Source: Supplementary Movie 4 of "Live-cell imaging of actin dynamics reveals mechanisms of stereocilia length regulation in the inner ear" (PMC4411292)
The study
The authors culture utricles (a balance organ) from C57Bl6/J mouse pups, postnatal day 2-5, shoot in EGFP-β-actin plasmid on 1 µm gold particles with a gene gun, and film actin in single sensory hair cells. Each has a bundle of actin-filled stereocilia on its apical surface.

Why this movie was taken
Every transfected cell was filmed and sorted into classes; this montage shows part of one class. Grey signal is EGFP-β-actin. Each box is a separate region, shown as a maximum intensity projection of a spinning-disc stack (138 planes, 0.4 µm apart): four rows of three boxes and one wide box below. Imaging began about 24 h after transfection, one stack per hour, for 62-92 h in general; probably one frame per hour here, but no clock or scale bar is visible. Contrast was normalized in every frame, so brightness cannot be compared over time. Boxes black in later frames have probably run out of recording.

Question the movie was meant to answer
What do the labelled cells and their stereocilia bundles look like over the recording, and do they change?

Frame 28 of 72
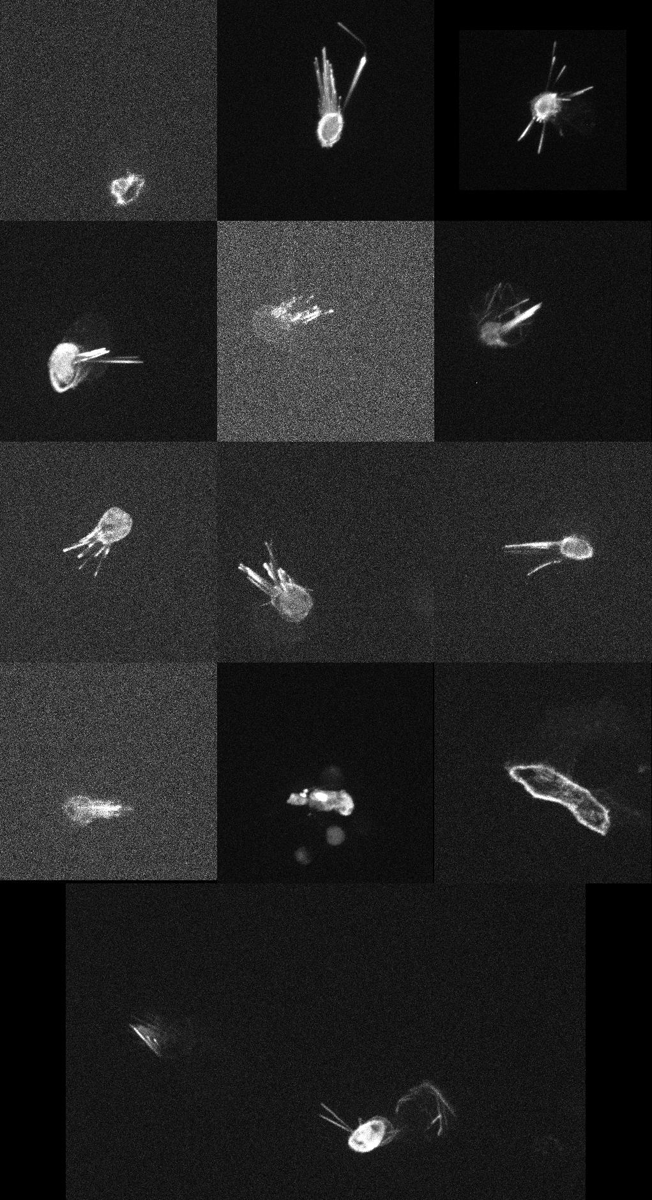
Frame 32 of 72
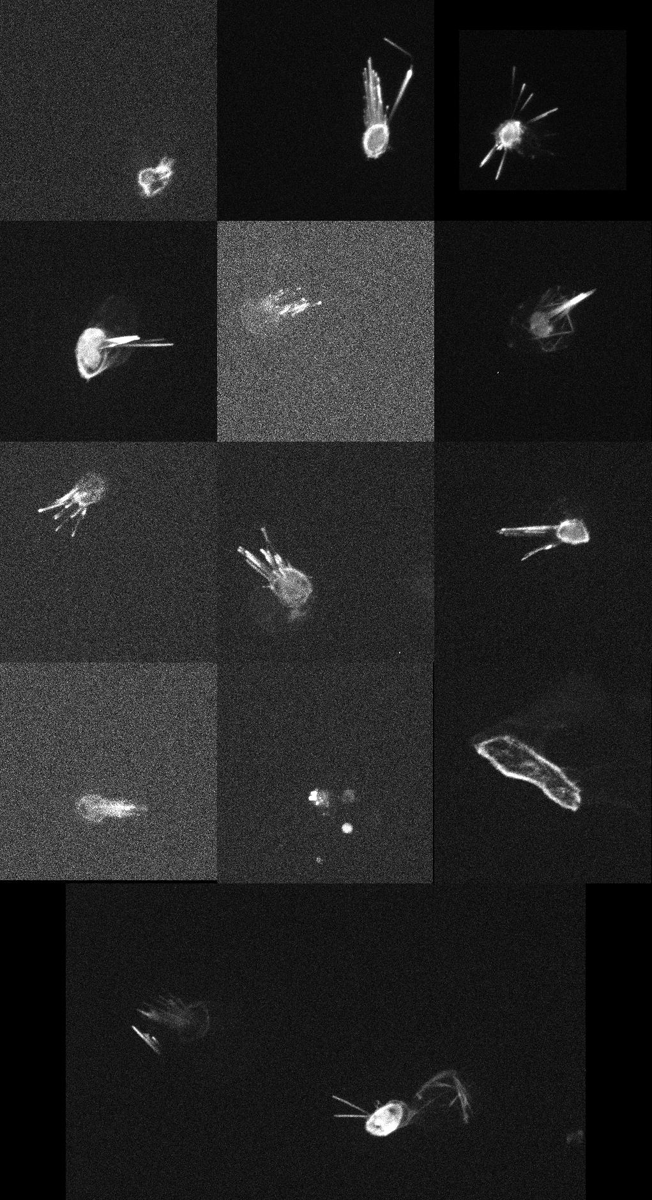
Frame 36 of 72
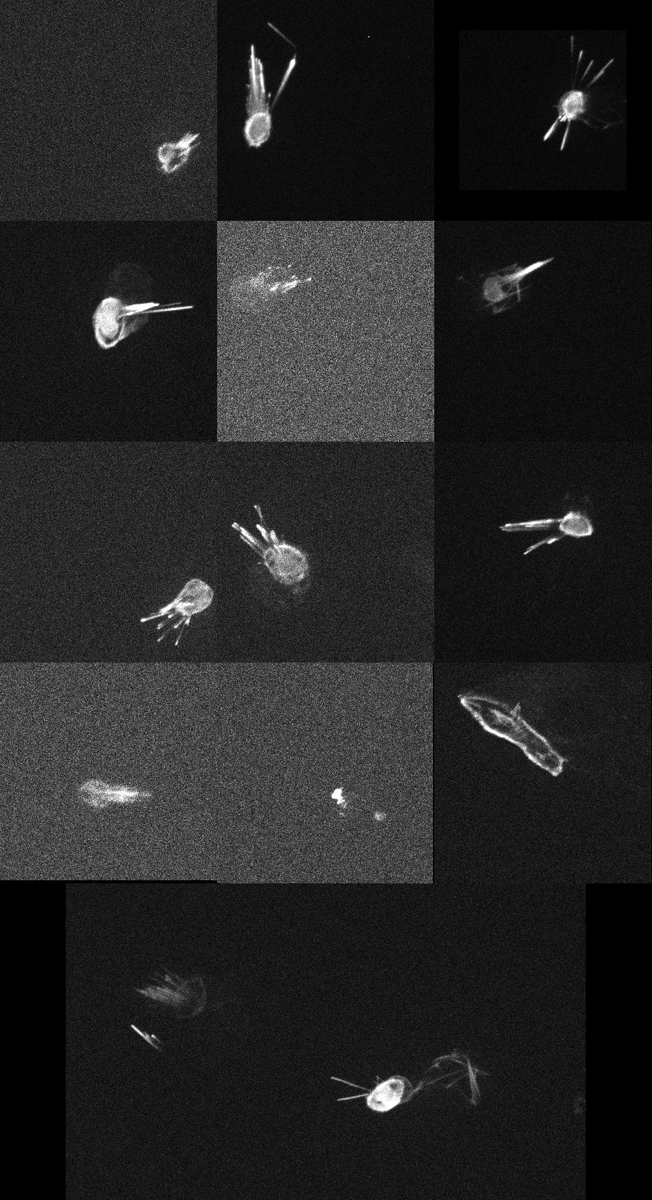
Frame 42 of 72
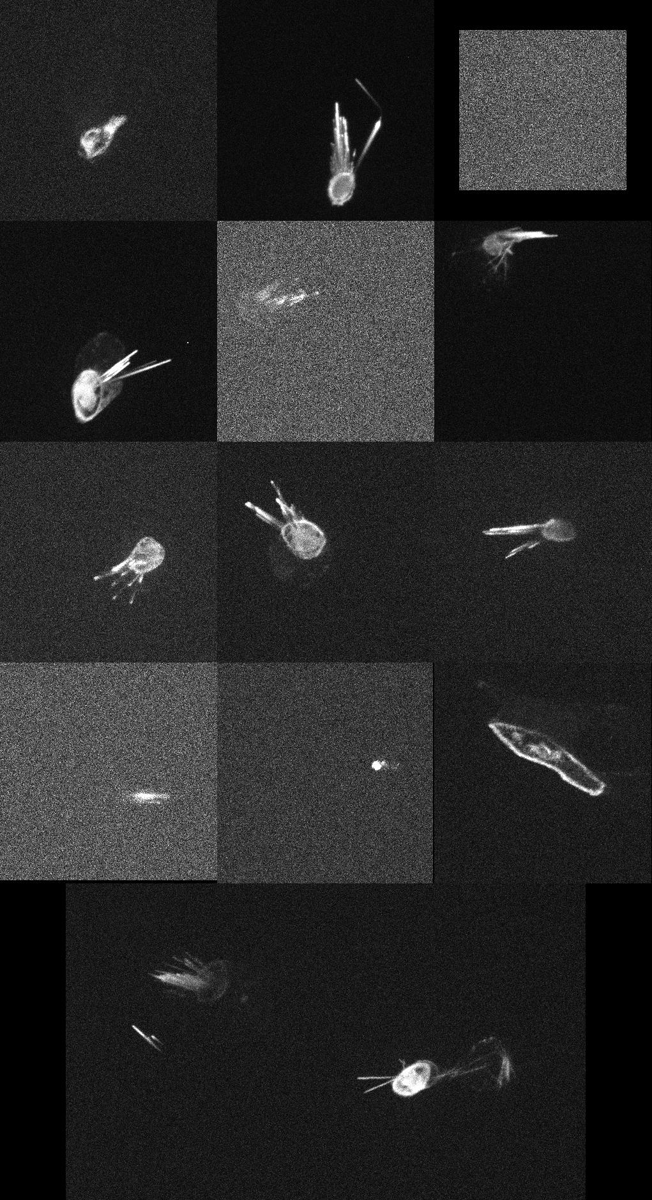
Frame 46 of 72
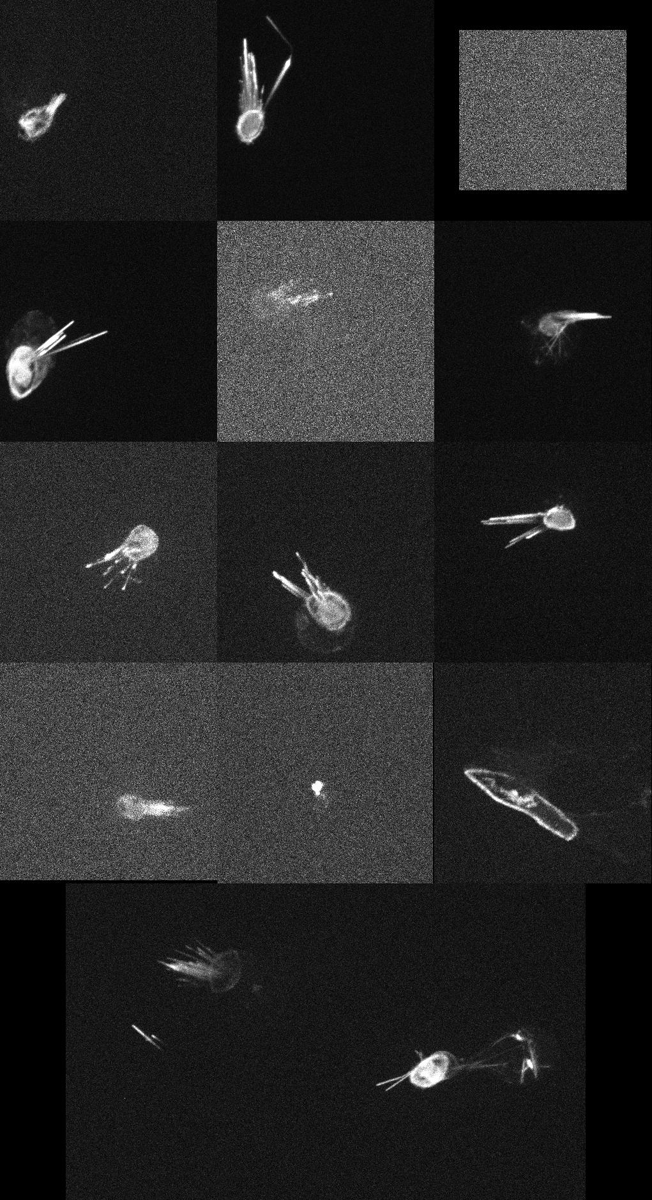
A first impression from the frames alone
Long actin strands run from the hair-cell apex into its body, and stiff crossing rods appear at their far end. Frames: filaments leave the bright apex and fan through a faint rounded outline. Their far end is diffuse at about 27-42, gathers into foci by 46, and becomes a star of straight rods by 49-63 that change angle without bending. Known: hair-cell F-actin is concentrated in the bundle, cuticular plate and junctions, and giant actin bundles descending from the cuticular plate (cytocauds) have been described in some vestibular hair cells. Inference: crosslinked bundles may be assembling ectopically deep in the body, from a descending bundle, misplaced or internalised stereocilia, or stress- or overexpression-induced actin rods. Gradual formation over about 10-20 h would be unusual live footage. A neighbouring cell or debris lying there is the main alternative.

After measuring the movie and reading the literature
One hair cell's actin cables become crossed rods
In one cultured mouse balance-organ cell carrying fluorescent actin, faint curved cables next to the cell top were replaced hour by hour by straight bundles and then a bright star of crossed rods; whether the star lies inside that cell, and what causes it, is untested.

Untested first: with maximum projections alone I cannot show that the star lies inside the hair cell, that it is new polymer, or what causes it. A test I could run, co-movement, failed to help: apex and star displacements correlate at about 0.9, but apex and a separate neighbour at 0.95. Everything drifts together.

What is seen, in one cell. Hair cells normally keep most filamentous actin in stereocilia, cuticular plate and junctions (established knowledge). Beside one bright hair cell with two remaining processes, a faint rounded outline holds a few foci at frames 4-16. A curved cable arches round a dark void by 19-25 and splits into straight members by 26-34; a strand from the apex reaches toward it from about 30. Parallel straight bundles stand there at 35-41, brighten at 44-48 and form a star of crossing rods to the end. The process therefore begins earlier than the first reader said.

The late brightening is local. From 43 to 48 the star peak goes 118 to 215, while processes, neighbour, fan and background barely change. Against a purely biological reading, the cell tilts or lengthens in projection (71 to 134 px), the field was repositioned at 18/19, 35/36 and 45/46, the 18/19 rise also affects the references, and much of the star's step spans 45/46. The bundles precede that event and were already brighter at 45, so repositioning is not the whole story.

Recurrence is weak. No star was seen in 13 other hair cells with visible bodies sampled across five movies. Three of these show fans or a curved cable and two show brief rod-like inclusions. One more hair cell in this movie has straight strands that rearrange, without a star. Apparent non-hair cells can form fibres or inclusions.

The authors set damaged cells aside and warn that EGFP-actin overexpression may harm hair cells. Figures 1-5 show no star. Nearest opened work: GFP-actin gives nuclear rods in fly oogenesis, and staurosporine drives stereocilia bundles into cochlear hair-cell cytoplasm. Wild-type EGFP-actin mostly incorporates normally in muscle cells, which speaks against tagged actin alone as cause.

I lean to ectopic actin bundling in this one stressed cell, about 50%, with an underlying cell or process about 20% and tilt or imaging depth about 18%. What remains new is the hourly sequence in a single cell. The original z-stack would settle its location.

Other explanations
1. Another process, cell or debris under the hair cell (about 20%, raised). For: no z; a separate neighbour moves with the apex at least as closely as the star does. Against: strands run from apex toward star within a faint common outline.
2. Tilt, depth change or repositioning reveals rods formed earlier (about 18%). For: projected lengthening 71->134 px, jump at 18/19, step across 45/46. Against: straight bundles at 35-41 and brightening already at 45; references steady at 45/46; stack is 55 um deep (138 x 0.4 um).
3. Internalised stereocilia or descending cytocaud-like bundle (about 8%). For: straight rods of stereocilium-like projected length; strand from the apex from about 30. Against: far-end cables appear before that strand; no bundle seen travelling; both visible processes remain.
4. Intranuclear or cofilin-actin rods (about 4% as a distinct claim). For: a dark void lies inside the early arch. Against: no nuclear or cofilin marker; cannot be tested.

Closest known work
Nearest opened: PMC12006845 (passages): GFP-Actin expression gives nuclear actin rods in Drosophila oogenesis. Same: tagged wild-type actin yields rods. Differs: nuclear site shown, fixed tissue, other cell type. PMC4321040 (passages): staurosporine causes resorption of stereocilia actin bundles into the hair-cell cytoplasm in postnatal mouse cochlea. Same: insult, hair-cell body actin. Differs: drug, bundle lost, stereocilia origin. PMC1779783 (passages): EGFP wild-type actin mostly incorporates normally; disease mutants aggregate, which counts against wild-type actin alone causing rods. PMC6981779 (passages): normal rootlets, cuticular plate and striated organelle; no deep star. PMC3338648 (passages): no cytocaud hit. Seen only as search abstracts: PMC8635511, PMC8119500, PMC3877059 (stress cofilin-actin rods), PMC3462194 (gene-gun actin in hair cells). Cytocauds: recalled, search empty. Left as new: the hourly cable-to-bundle-to-star sequence beside one vestibular hair cell.

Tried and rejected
Co-movement as proof of one cell: withdrawn, a neighbour moves with the apex as well or better. Contrast rescaling as cause of the late brightening: rejected, references steady from 43 to 48. The 45/46 repositioning as sole cause: not supported, rise began by 45 and bundles were present by 35-41, but a contribution is not excluded. The 18/19 step: treated as unreliable, since neighbour and processes brightened too. Start at frame 27: corrected to about 16-19. Claim that expression level causes it: not tested; bright cells without a star speak against a simple dose effect. Rods 'without bending' and absolute lengths: not measured.

